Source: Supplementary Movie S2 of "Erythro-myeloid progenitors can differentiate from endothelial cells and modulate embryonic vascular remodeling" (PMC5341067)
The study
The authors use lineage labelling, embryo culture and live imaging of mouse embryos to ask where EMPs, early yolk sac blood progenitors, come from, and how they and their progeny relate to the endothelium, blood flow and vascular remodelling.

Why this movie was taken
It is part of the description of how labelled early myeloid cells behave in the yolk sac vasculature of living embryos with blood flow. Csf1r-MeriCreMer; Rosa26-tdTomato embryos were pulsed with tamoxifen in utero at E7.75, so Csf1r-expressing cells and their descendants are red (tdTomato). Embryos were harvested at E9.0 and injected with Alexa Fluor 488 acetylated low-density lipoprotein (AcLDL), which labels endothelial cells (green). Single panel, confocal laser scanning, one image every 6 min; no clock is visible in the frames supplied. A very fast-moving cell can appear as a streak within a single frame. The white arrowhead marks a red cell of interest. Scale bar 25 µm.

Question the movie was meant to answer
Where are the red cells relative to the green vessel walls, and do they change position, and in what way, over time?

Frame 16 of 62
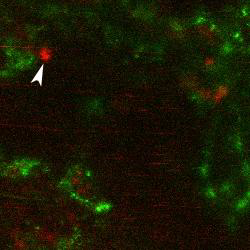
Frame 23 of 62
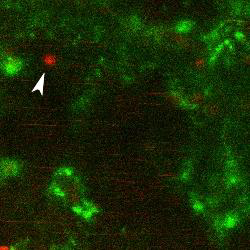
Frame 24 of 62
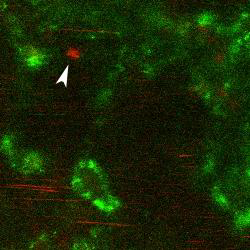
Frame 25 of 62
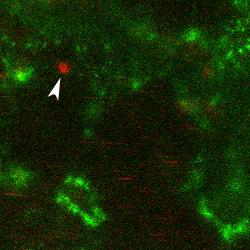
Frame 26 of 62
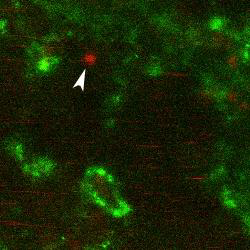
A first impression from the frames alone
A rounded Csf1r-lineage cell crosses a perfused channel by slow creep, with no visible protrusion. Seen: judged by eye on the sheets, the cell gains about 90 µm on the faint mid-lumen AcLDL spot between frames 18 and 58. Over the same time the old patch, the faint spot and the ring keep their mutual spacing to within a few µm to about 10 µm. This makes shear an unlikely explanation for the net path, though not for single steps. Labelled blood cells streak past throughout. The cell stays round and compact, pauses, speeds up in frames 49-58 and falls back after frame 58. Inference: it may be weakly adherent and creeping on the roof or floor of the channel. That would lie between rolling and the elongated, protrusive crawling expected of patrolling cells, and could be an immature form of intravascular motility in early myeloid progenitors.

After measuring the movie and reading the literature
Round embryonic blood cell creeps across flowing vessel
In one living mouse yolk sac, one round early blood cell shifts about 95 micrometres across a vessel over four hours while other labelled cells shoot past; the paper already shows this slow track, and the movie cannot tell whether the cell crawls, is nudged by flow, or lies in tissue above or below the vessel.

What cannot be tested comes first: there is no z-stack, flow arrest or adhesion block, so why this cell moves is unknown. What can be said concerns one cell in one embryo.

After leaving an endothelial patch, a round Csf1r-lineage cell takes four hours to cover about 95 µm in a yolk-sac vessel, while other labelled cells streak by. Against three landmarks the distance is 93-98 µm. A recheck weakened part of this. The right side of the field deforms: over frames 38-58 the lower wall shifted 13 µm and a wall cell 22 µm, in the same sense as the arrowed cell. Much of the 19 µm gained in frames 38-49 may be tissue movement. The last run is firmer: 42 µm in frames 49-58, with tracked walls moving about 5 µm or less. Single-step detail is unreliable, since red control objects jitter as much as the cell. The cell is compact, axis ratio 1.2; thin protrusions would be missed.

Fast-cell streaks tilt one way in 31 of 38 cases, 2 the other, which suggests rightward flow if the scan is one-way and top-to-bottom. The creeping cell also heads right (26 larger steps against 4). Nothing here shows movement independent of flow, the property of adult patrolling monocytes that the paper cites when calling this patrolling.

A cell weakly held to the roof, floor or rim is the likeliest reading (about 45%); a cell in an overlying layer is a serious rival (about 28%). Green signal beside it in nearly all frames fits either. The first reader's place between rolling and patrolling fails on speed: yolk-sac rolling is about 25 µm/s and adult patrolling 9-36 µm/min, against 0.37 µm/min here. Roundness is expected, as trafficking yolk-sac pre-macrophages are spherical.

One of two other movies, S3, has a similar compact mover at about 1.25 µm/min, with uncertain identity early on and elongated forms in a few frames. S1 does not test creeping.

The source paper already describes this slow passage and draws its track in Figure 6. What is added is a drift-corrected speed, a warning about tissue deformation, and a doubt about the word patrolling. That is a caution, not a discovery.

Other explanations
1. Cell in tissue above or below the lumen, seen in projection: about 28%. For: tissue-like speed, dimming with depth, green haze beside it in nearly all frames, some co-movement with the right side. Against: 42 µm in frames 49-58 not shared by visible walls; remains visible when the lumen is sharp.

2. Stop-and-go rolling, or more than one cell under the arrow: about 12%. For: 6 min gaps. Against: largest step 9.4 µm; comparable red blobs within 25 µm in only 4 of 46 frames.

3. Mainly tissue deformation or focus drift: about 12%, raised from 5% after a check. For: right wall moves 13-22 µm in the same sense. Against: left, centre and late right-side landmarks cannot give 95 µm, nor 42 µm in frames 49-58. Partial contribution is likely.

4. Other: about 3%.

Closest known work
Nearest: PMC5341067 (source; passages opened): the same cell and slow traverse, track plotted, called patrolling. New here: only landmark-corrected numbers, the wall-deformation caution and the speed comparison.

PMC5758709 (passages opened): spherical yolk-sac CX3CR1+ and CSF1R+ cells enter vessels, flow at about 210 µm/s, roll at about 25 µm/s, sometimes re-adhere transiently. Same tissue, lineage and shape; hours-long creep not found in passages read; its movies not viewed.

PMC5742122 (passages opened): adult patrolling 9-36 µm/min, downstream bias in arteries only. Similar idea, 25-100 times faster.

PMC7858264 (passages opened): fetal neutrophil rolling, adhesion and crawling observable in yolk sac; different cell.

PMC8485030: seen in search results only, not opened.

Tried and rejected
Peak-finding on the ring slid off its centre; template matching used instead. Yellow wall-cell template failed (score 0.00, edge padding), so its 22 µm comes from blob following only. Strict streak detection found 1 streak within 15 px of the cell; the sensitive test gave a small post hoc excess, not relied on. My first green measure covered only the upper side of the cell; redone on both sides. S3 tracking in frames 1-3 and 26-27 dropped as ambiguous. Step statistics dropped after red controls proved equally noisy.

